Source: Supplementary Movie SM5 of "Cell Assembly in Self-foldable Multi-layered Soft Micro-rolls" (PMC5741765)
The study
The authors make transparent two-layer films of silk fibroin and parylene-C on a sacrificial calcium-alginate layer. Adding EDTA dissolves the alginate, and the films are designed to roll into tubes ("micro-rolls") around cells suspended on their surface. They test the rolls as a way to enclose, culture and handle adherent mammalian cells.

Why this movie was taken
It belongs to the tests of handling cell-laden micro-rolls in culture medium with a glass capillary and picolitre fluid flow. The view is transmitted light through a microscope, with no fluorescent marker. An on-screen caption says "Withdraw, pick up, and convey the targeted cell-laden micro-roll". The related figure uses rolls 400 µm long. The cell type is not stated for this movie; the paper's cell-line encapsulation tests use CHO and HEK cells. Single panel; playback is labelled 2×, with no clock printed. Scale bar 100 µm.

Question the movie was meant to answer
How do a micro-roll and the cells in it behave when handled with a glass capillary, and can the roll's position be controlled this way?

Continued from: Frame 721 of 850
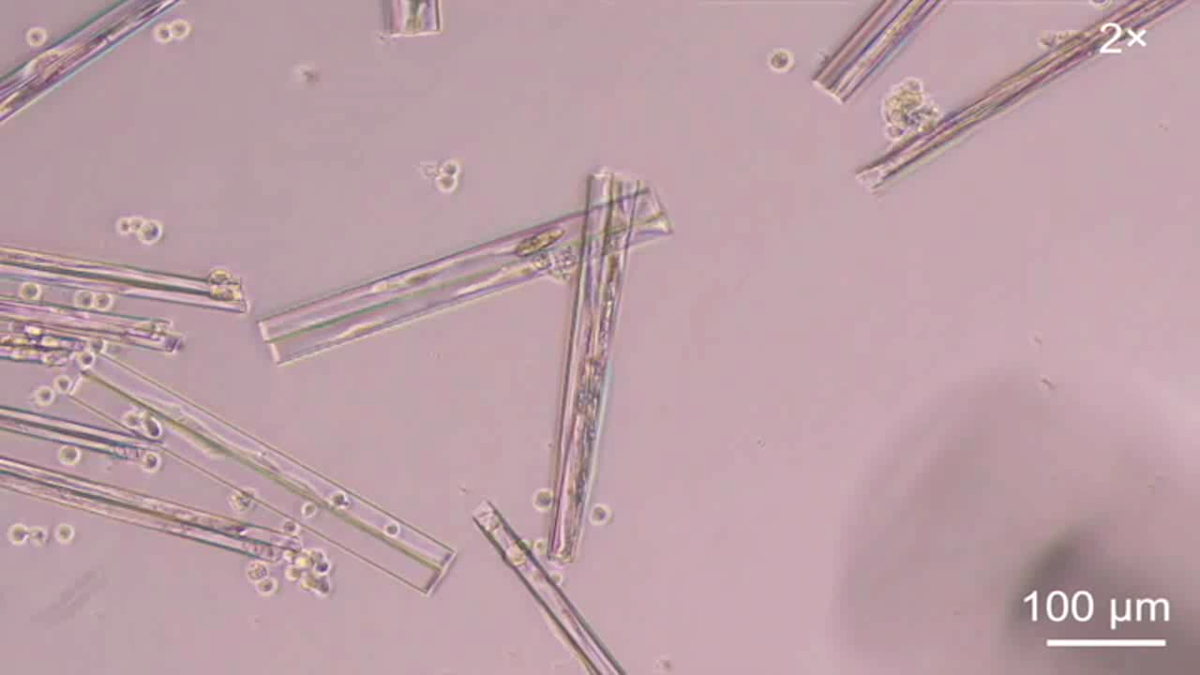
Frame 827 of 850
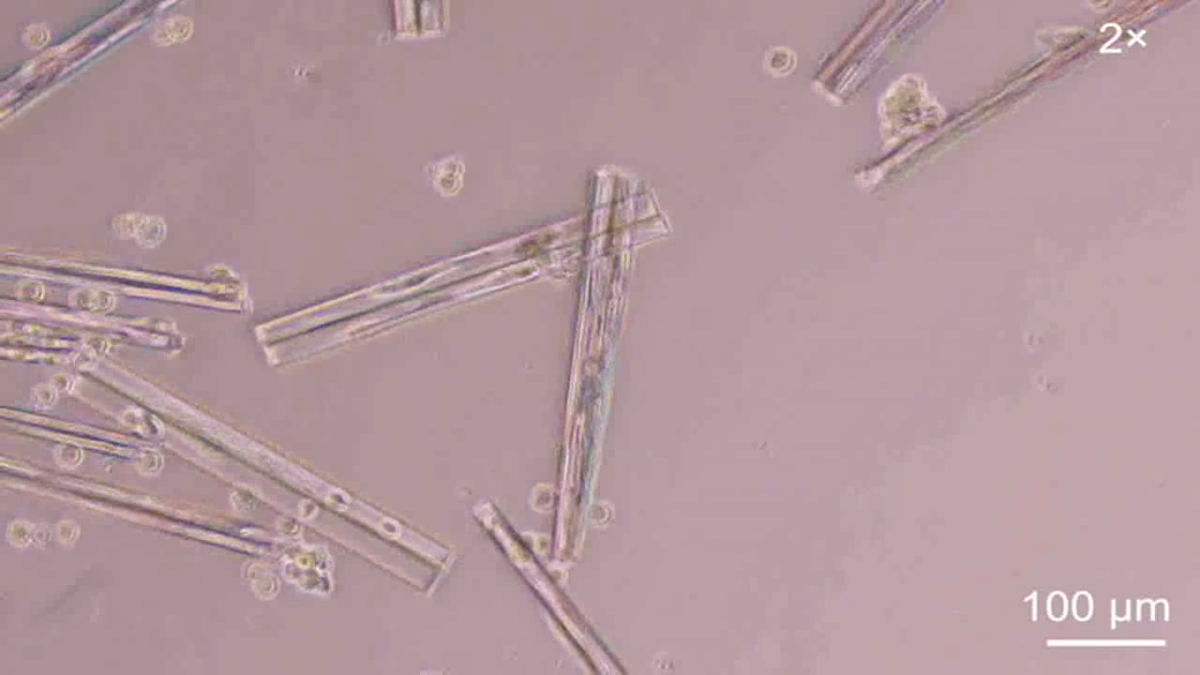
The delivered roll, with the cells it probably still holds, is now independent of the capillary and stays where it settled. For the first part of the interval nothing moves. The raised capillary then slides out of view quite quickly, and the roll does not follow, turn or separate from the neighbour it crosses. Even the loosely held single cells and pairs keep their places, so the withdrawal creates no detectable wake at the dish floor. Weight and contact are probably enough to hold the roll in still medium; firm cell adhesion to the dish is not needed to explain this.

Late on, the free cells gain doubled, broader rims, and the elongated refractile body inside the roll becomes a dark smudge. The whole field changes together, so this is refocusing, not swelling, spreading or cell loss.

The roll was thus picked up, carried and left in a chosen area, but its final angle and contact with a neighbour were not controlled. Cell viability and the fraction retained remain unmeasured here.

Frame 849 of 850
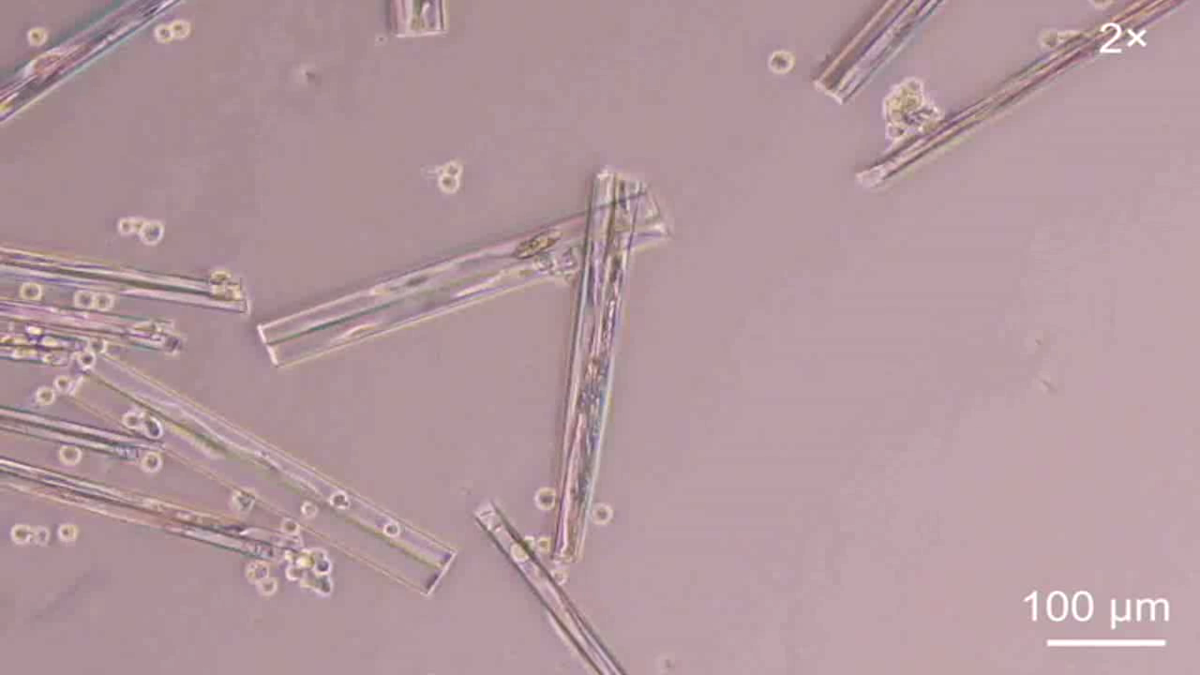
The delivered roll and its cells simply stay where they were left, with no capillary or detectable flow acting on them. Neither the roll nor its neighbours visibly turn or slide, and the loose single cells and pairs keep their places, so weight and contact still suffice to hold everything.

The free cells' doubled rims tighten into crisp circles, mostly midway through, as the whole field refocuses. This confirms that their earlier broadening was optical. They remain round and show no sign of spreading.

Inside the delivered roll, the dark smudge returns as a granular, elongated body about 35–40 µm long, too long for one of these round cells and probably a small retained group. The rest of the lumen looks largely clear, whereas the roll it crosses has granular material along much of its length.

The delivered roll's end beyond the crossing softens as the floor cells sharpen, so it is probably propped on its neighbour; my earlier view that the roll lay fully settled needs that qualification. Cell survival and attachment remain untested.

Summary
Each micro-roll is a thin silk fibroin–parylene-C tube that encloses cells and shields them from outside flow, so fluid forces act mainly on the film. No clock is printed, so times are frame numbers.

At rest (1–47), the roll holds granular material that fits cells, with a knot of rounded cells at one end. Suction sorts bodies by how firmly they are held (73–107): loose debris and a single cell move first, while most large clumps stay. The roll then breaks free as one straight body (by 169), stalls at the rim (191) and is swallowed end-first just behind the knot (by 225). The dish moves beneath the lifted capillary (269–325) before the scene dissolves to a destination with other rolls, where the capillary is lowered with the roll faintly visible inside (389–425).

Outflow returns the roll to the mouth (473–507), where it catches before being ejected (by 557). It rocks while tilted (581–621), is swung again as the capillary lifts, sinks (by 671), and remains across a neighbour after the capillary leaves (827–849). The free cells stay round throughout.

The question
The movie answers this partly. Handling and coarse position control are clear: suction captures the roll end-first (169–225), and outflow delivers it to a new area (473–557), where it stays after the capillary withdraws (827–849). The roll remains straight, with similar length before and after. Fine control is not shown: it catches at the rim, swings freely (557–671) and ends across a neighbour, which is displaced by the jet and probably also by the arriving roll (507–581).

The cells' response is less certain. None visibly leaves the roll, and a refractile group probably remains inside (849), but much of the lumen looks clear. Rounded bodies cling to the capillary rim after transport (389 onward) and could be lost cells or debris. The roll is out of sight during transport and the footage is edited there, so its identity is inferred. Viability is untested.

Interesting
1. The delivered roll looks emptier and wider than the captured one, about 40 against 30 µm (1 versus 721–849). The film may have loosened and cells may have been lost inside the glass, but rotation, focus, film folds or an exchanged roll could explain it. I am confident of the difference, but not of its cause. Labelled nuclei in an individually marked roll, counted and measured before and after transfer, would test this.

2. The knot of cells shifts, stops, tapers toward the roll and enters the glass just ahead of it (73–225). A cell contact or matrix strand may tether it, although shared flow could suffice. Confidence is low to moderate. Cadherin and fibronectin staining, or calcium chelation versus brief protease treatment before suction, could distinguish the links.

3. Flow separates free cells from clumps: singles and some pairs travel while most large clumps stay (107, 507). I am confident of the difference, but not of its cause: weight, distance from the mouth or adhesion. Calibrated flow over single cells and clumps at matched distances, on adhesive and non-adhesive dishes, would separate these.

